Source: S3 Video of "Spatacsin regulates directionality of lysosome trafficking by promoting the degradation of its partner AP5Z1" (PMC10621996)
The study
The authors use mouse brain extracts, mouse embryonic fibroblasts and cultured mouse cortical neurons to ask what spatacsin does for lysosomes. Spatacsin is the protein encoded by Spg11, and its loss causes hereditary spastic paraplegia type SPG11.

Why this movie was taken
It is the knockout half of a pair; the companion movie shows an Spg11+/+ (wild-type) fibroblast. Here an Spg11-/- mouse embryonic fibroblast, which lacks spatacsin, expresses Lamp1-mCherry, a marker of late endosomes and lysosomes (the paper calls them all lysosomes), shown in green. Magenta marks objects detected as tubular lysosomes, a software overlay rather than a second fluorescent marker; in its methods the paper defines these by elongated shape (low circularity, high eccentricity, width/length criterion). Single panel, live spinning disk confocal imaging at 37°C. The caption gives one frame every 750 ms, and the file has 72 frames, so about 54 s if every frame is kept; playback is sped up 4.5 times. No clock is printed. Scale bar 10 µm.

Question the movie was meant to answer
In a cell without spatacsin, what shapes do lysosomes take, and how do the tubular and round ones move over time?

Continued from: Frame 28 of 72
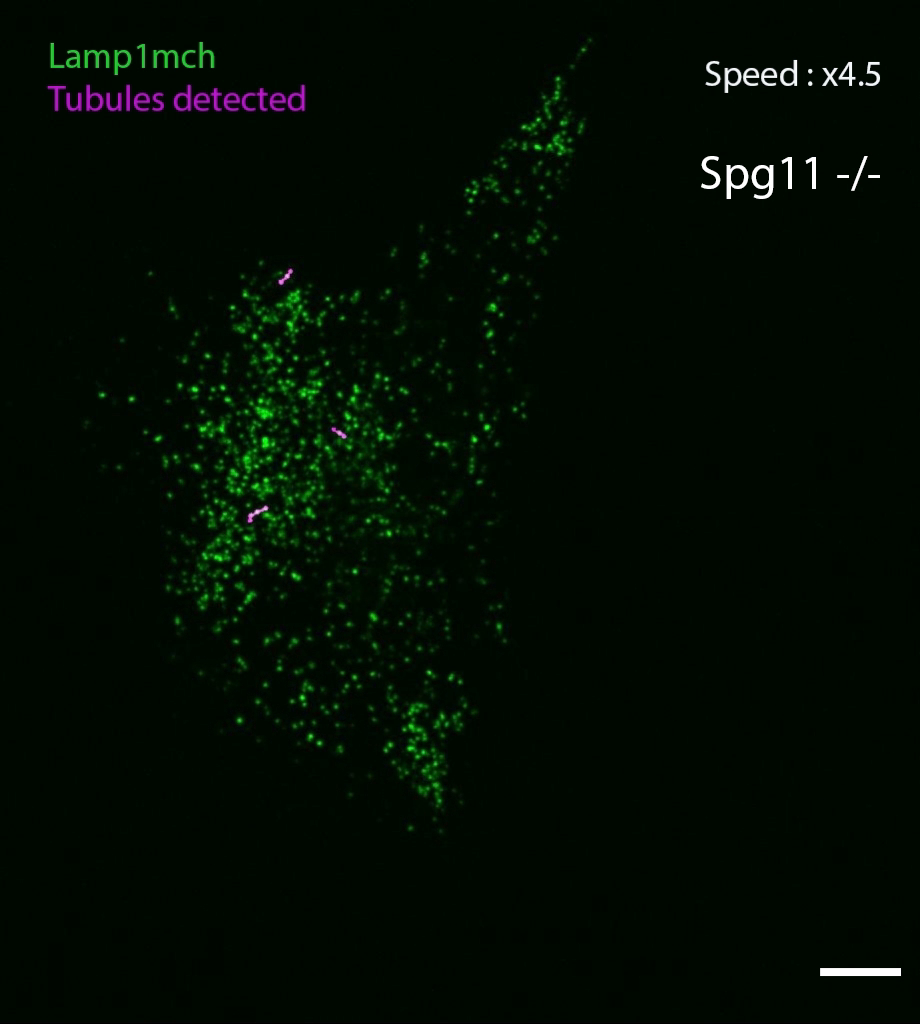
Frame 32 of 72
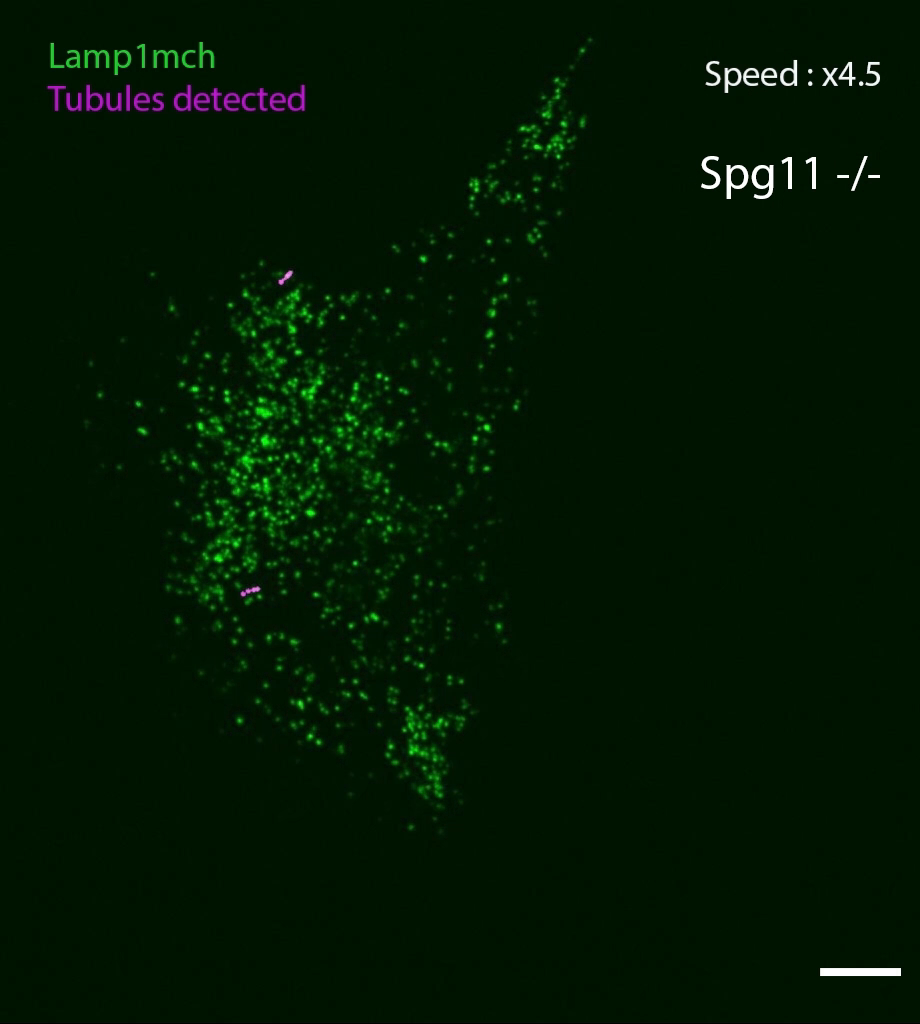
In the periphery of this spatacsin-null cell, one lysosome appears to part in two. Beside the isolated lysosome that had moved outward, a small Lamp1 punctum appears about 2.3 µm farther out within a single 0.75 s interval, then moves another 1.5 µm away. The larger one loses about a third of its signal at the same moment, and the two together nearly match what it held before. Scission followed by outward transport would do this; so would a small docked lysosome letting go.

The object at the upper edge of the cell body stays detected through all five frames (3 s), keeping its site, angle and roughly 2.4 µm length. Because separate beads were resolved there before, a tethered row of round lysosomes remains more likely than a tubule. The bent object deeper in the cell body lasts one more frame and then drops out, leaving puncta. The others each appear once; the latest, near the lower cell body, is a row of separate beads. At the sparse margin, the arms of the swollen tubule shorten slightly.

Another bright peripheral lysosome moves outward about 2 µm, mostly in the last 0.75 s, while a neighbour shifts about 1 µm inward. The opposite movements argue against cell drift and fit kinesin- and dynein-driven steps.

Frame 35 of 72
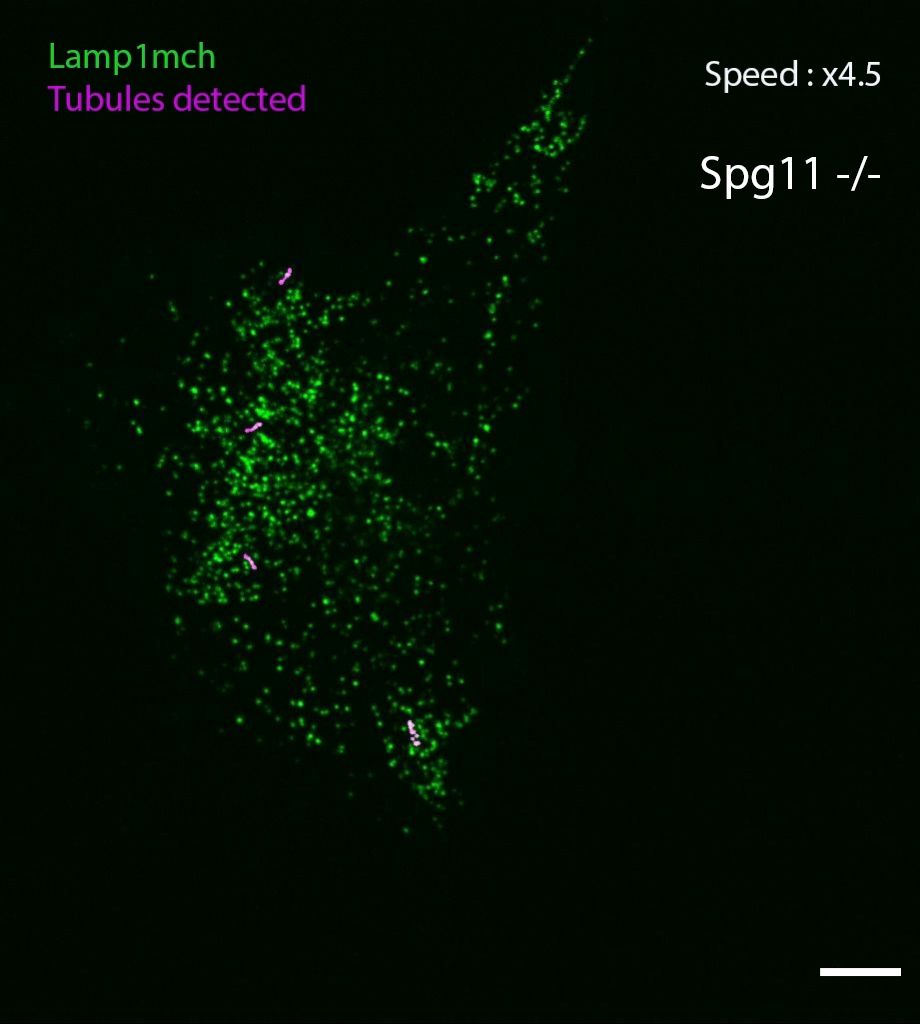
Elongated detections in the knockout cell turn over without travelling, while most of its lysosomes stay round and shift little. Detections run from two to four, three and four over 2.25 s, a turnover of flagged objects rather than a trend.

The object at the upper edge of the cell body drops out for two frames, and its site then resolves into several puncta, one of them to the side; it is detected again 0.75 s later at a slightly steeper angle. A tethered group of round lysosomes shifting in and out of line fits better than a tubule cut and regrown. Beaded objects near the protrusion's tip (4–5 µm) and in the end cluster (about 3 µm) each hold for two frames, the latter shifting by about 1 µm; both lie in crowded puncta, so tethered rows remain likely. The remaining cell-body detections each appear once. At the sparse margin, the swollen tubule is again about 2.8 µm from end to end, unflagged.

In the protrusion, one round lysosome has started to move steadily toward the cell body, about 1 µm in 1.5 s. The peripheral lysosome that had just stepped outward now barely moves, consistent with a pause after a motor-driven step.

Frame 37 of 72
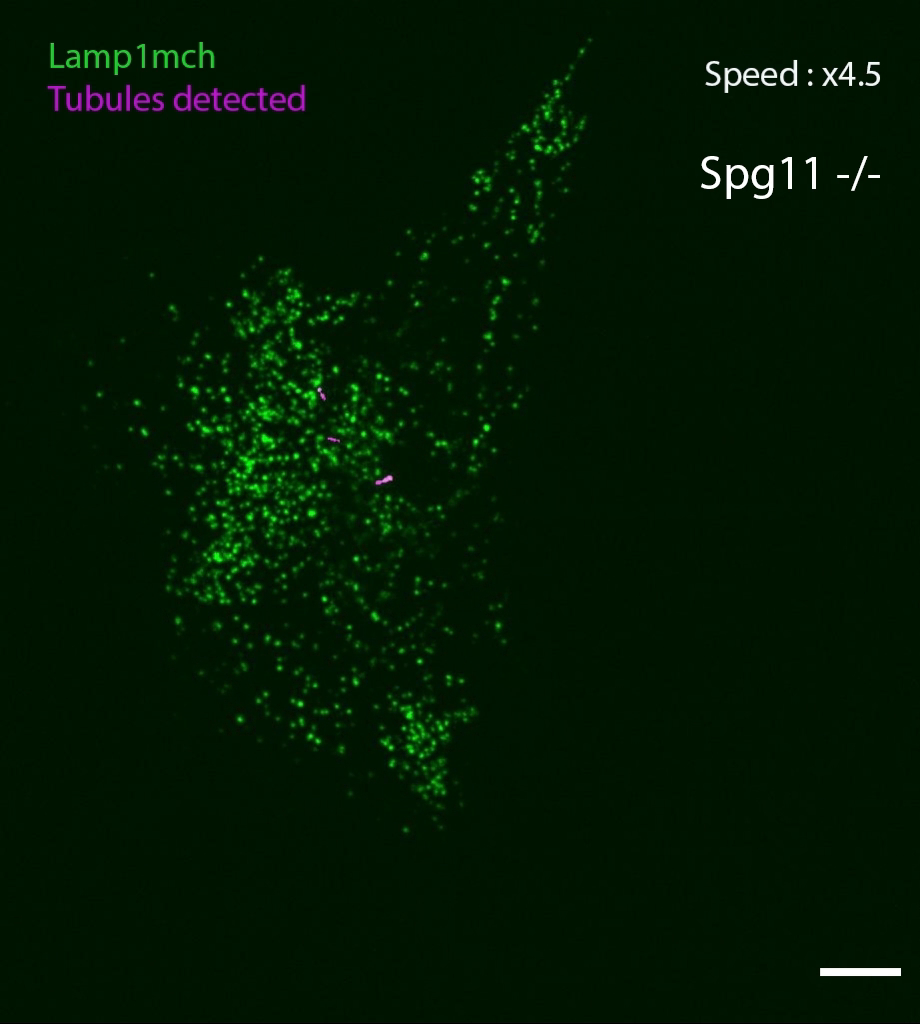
The knockout cell's flagged objects turn over completely while its round lysosomes barely move, so the flags probably still reflect brief local alignments more than tubules being made or cut. All four earlier detections are lost within 1.5 s. Only the end cluster retains one at 0.75 s, shifted by about 1 µm, so it could be the same beaded row or a neighbouring one. At the upper edge of the cell body, small Lamp1 puncta occupy the site in both later frames, as expected if a tethered group of round lysosomes had been flagged there.

The tubule at the sparse margin changes form instead of vanishing. Its central swelling now sits at the outer end with a curved tail, so membrane has drawn to one side while total extent stays about 2.5 µm.

Three objects of about 1.5–2 µm now appear in the central cell body, far from the lost ones. One has a bulb and a narrow tail, as a tubule leaving a round lysosome might, but a single frame cannot show outgrowth. The isolated peripheral lysosomes remain paused.

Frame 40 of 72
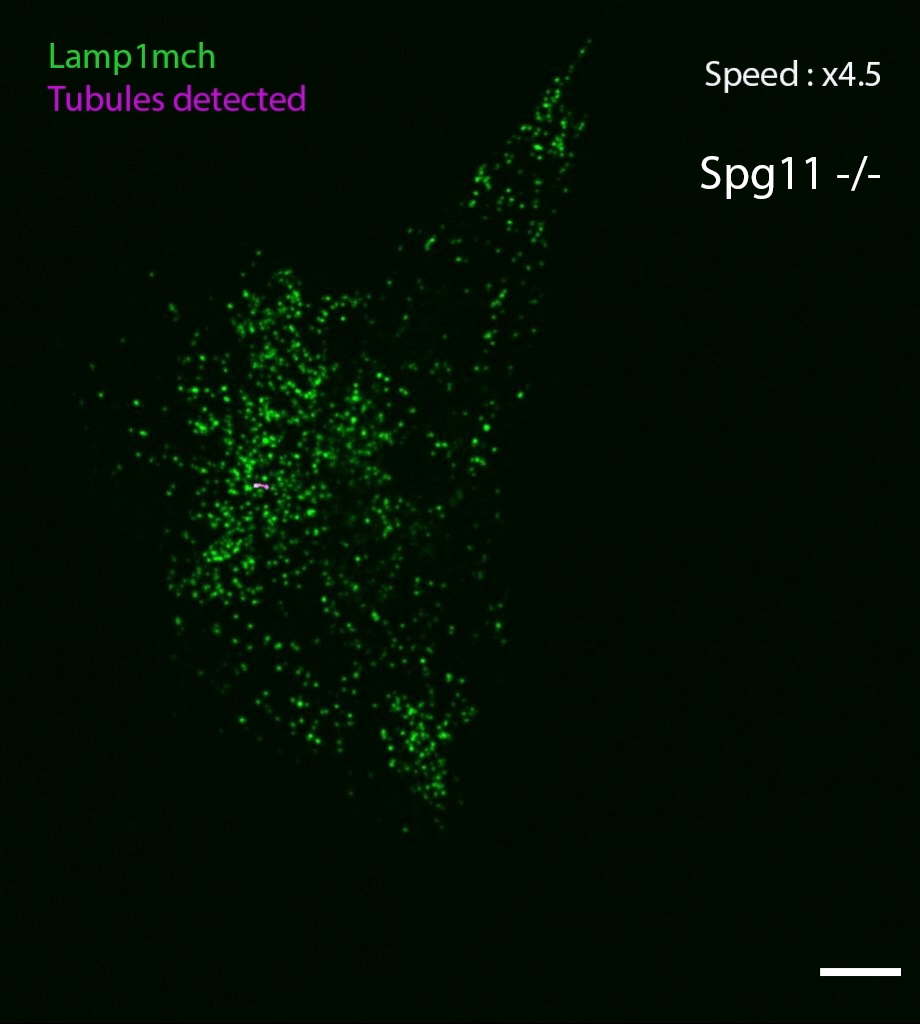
The knockout cell again fails to show a tubule growing or travelling. Its tubule-like objects shorten or drop out while the surrounding round lysosomes mostly hold position. Detections run three, two, three, one over 2.25 s, which is turnover without a trend. The bulb-and-tail object is lost within 0.75 s, so outgrowth gains no support. A beaded row nearly 4 µm long then appears briefly near another earlier detection; extension would need about 3 µm/s, so merged neighbours are likelier.

The most informative object lies deep in the cell body. It keeps its site but shortens from about 3 to 2 µm in 0.75 s, mainly at the brighter end. Scission or retraction is possible, but puncta crowd that end, so a round lysosome leaving the outline fits as well. Another, about 2.4 µm long, holds still for 0.75 s and is then lost.

Near the protrusion's base, a bright lysosome appears to move 1.5–2 µm toward the protrusion, consistent with motor-driven transport if it is the same organelle.

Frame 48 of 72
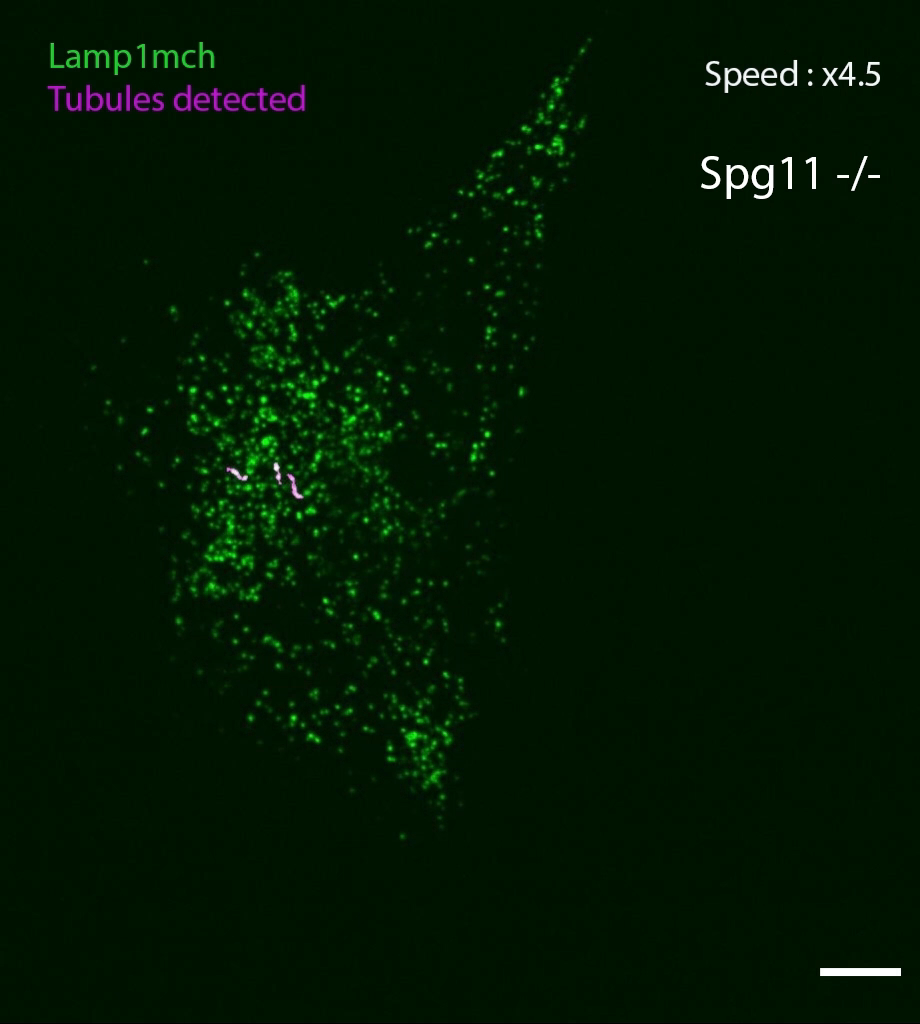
The margin tubule in this spatacsin-null cell begins to shorten. Its hooked tail draws back toward the bulb, and its whole extent falls from about 2.7 to 2.3 µm over the last 3 s without visible separation of a fragment or a clear loss of Lamp1 signal. Retraction fits best, although tilting out of the focal plane could shorten it too.

Elsewhere tubule-like objects form only sporadically, from none to four, ending at three. None meets the criterion at one moment, yet 0.75 s later three objects about 2.5–3.5 µm long lie close together in the central cell body. Outgrowth would need roughly 3–4.5 µm/s at three sites at once, so lysosomes already packed there more likely aligned. One object, about 2.5 µm long on the far side of the cell body, keeps its place and angle for 0.75 s before dropping out, which fits a tethered pair or a short anchored tubule.

Round lysosomes continue directed runs: one in the protrusion keeps moving toward the cell body, about 3 µm at roughly 0.7 µm/s. Isolated peripheral ones shift by about 1–2 µm in either direction, which suggests intermittent bidirectional transport around long pauses.

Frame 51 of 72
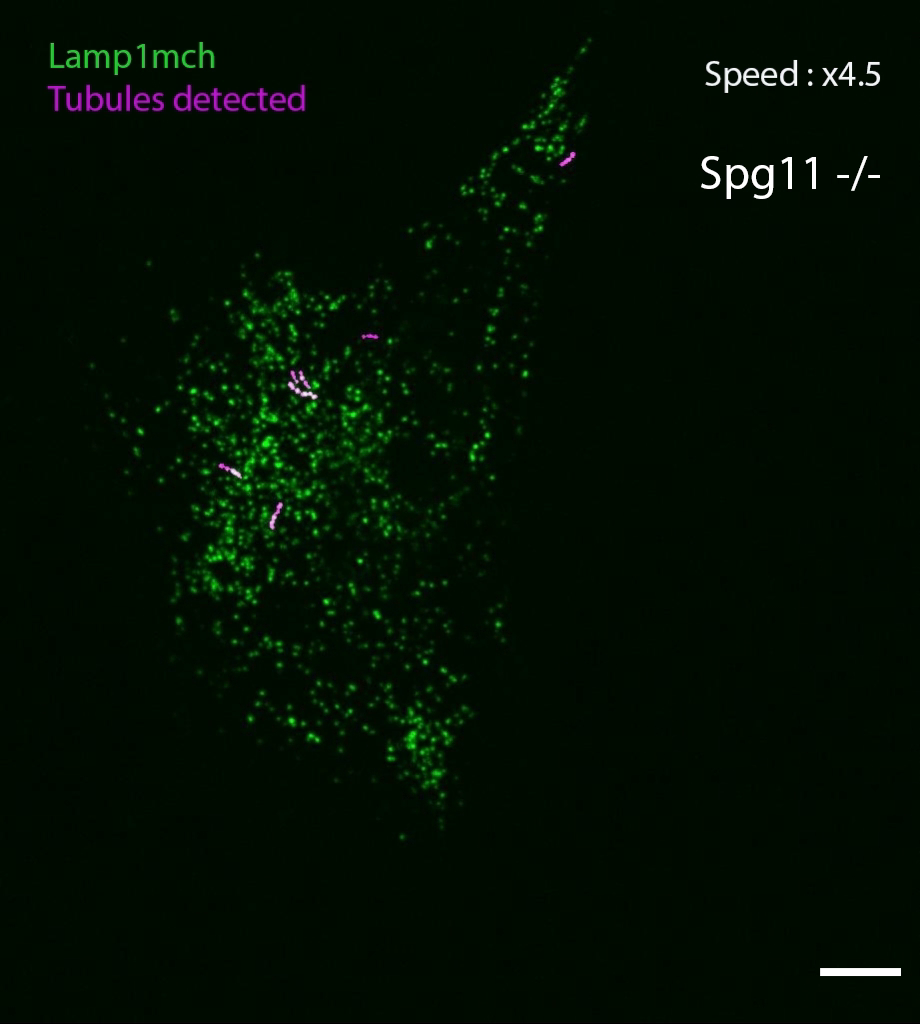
At the sparse margin, the one lysosome that has clearly been tubular folds into a compact, lobed body about 2 µm across, continuing its retraction with no separate fragment visible. Meanwhile flagged objects elsewhere rise briefly. Detections go from three to two to four, then to about seven at five sites, the highest count seen so far; a single-frame peak does not establish a burst of tubulation.

Two of the new candidates hold their place for 0.75 s: a beaded row about 4 µm long in the upper cell body and a roughly 3.5 µm object deeper in. Two shorter strands then appear beside the row, making it look forked. A branching tubule is possible, but strands forming among crowded puncta more probably reflect round lysosomes lining up.

Of the earlier trio, the longest keeps its site and shape for one more frame, then drops out. Another is lost and reappears within about 1 µm at a similar angle 2.25 s after it was first flagged, which fits a tethered structure wavering around threshold. Most round lysosomes hold position, including those in the protrusion.

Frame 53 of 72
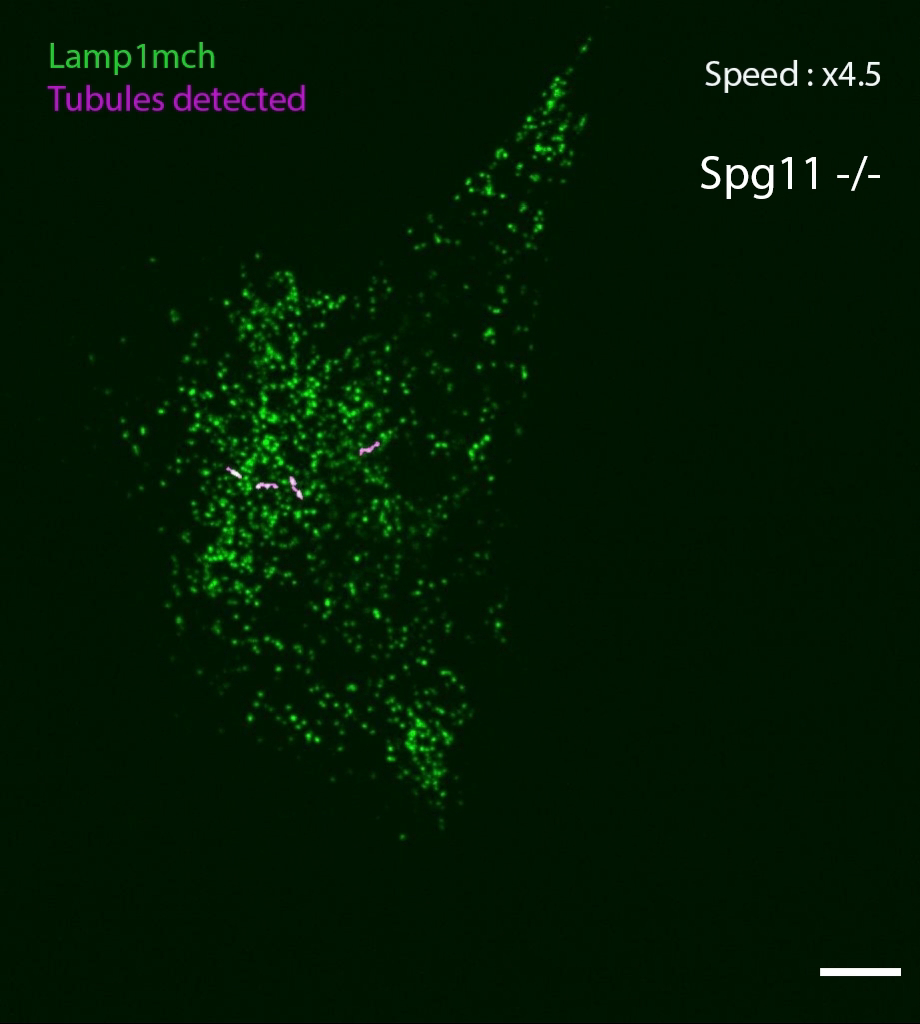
This knockout cell's brief rise in tubule-like objects has already reversed, so it was not a sustained burst of tubulation. Detections fall from about seven to four within 0.75 s and stay at four. The forked object in the upper cell body is lost at the first step, leaving puncta at its site, which favours round lysosomes that briefly lined up over a branching tubule.

Two objects deep in the cell body, about 3 and 2.5 µm long, each keep their place and shape across two consecutive frames, fitting short anchored tubules or tethered rows. Two others reappear where they had been flagged earlier. One returns only a little over 2 µm long, with its brighter end remaining; retraction or scission is possible, but a neighbour leaving the outline fits equally well. The longest of the earlier trio is detected again after 3 s at the same site, so a tethered row or tubule persists there below threshold.

In the central cell body, a roughly 3.5 µm object is replaced by a shorter one lying just beyond its end. Travel would need nearly 5 µm/s, so these are probably different lysosomes. In the protrusion, puncta only regroup locally.

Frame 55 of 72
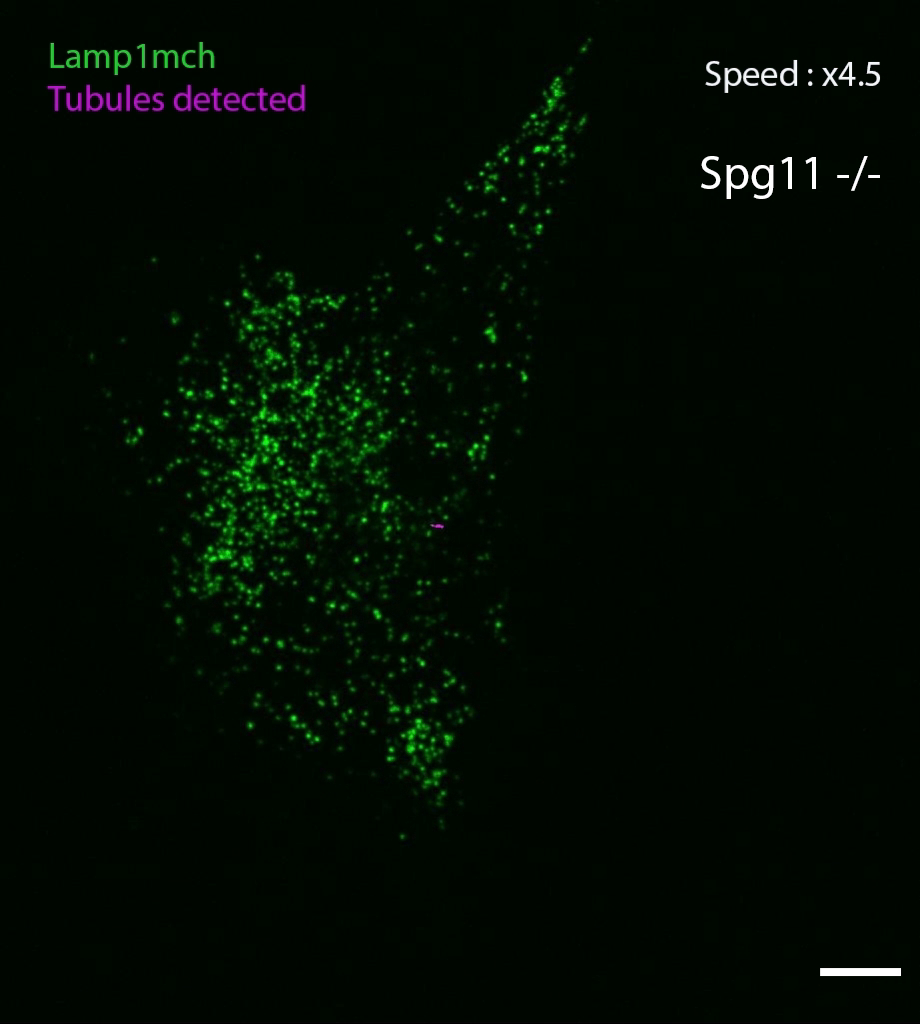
The margin tubule of this knockout cell has now rounded up completely. Its lobes merge into a single, almost circular Lamp1-positive body about 1.9 µm across, lying about 0.5 µm nearer the cell body. Its signal is not reduced and no fragment appears beside it, so the membrane was probably retracted into one lysosome rather than cut off.

Flagged objects also become rarer, down to one. All four earlier detections are lost within 0.75 s, including the two deep in the cell body that had held their shape, and Lamp1 puncta still crowd those sites. Simultaneous scission at four places is less likely than neighbouring round lysosomes shifting out of line, or short tubules slipping below the detection threshold. One object about 2.5 µm long then appears for a single frame; the current one, about 1.5 µm long, lies some 7 µm away. Travel would need about 9 µm/s, so it is a different structure.

Near the protrusion's base, one round lysosome runs about 2.5 µm toward the cell body in 1.5 s, a clear motor-driven run. In the protrusion, clustered puncta spread along the edge over 1–2 µm. Most lysosomes elsewhere hold position.

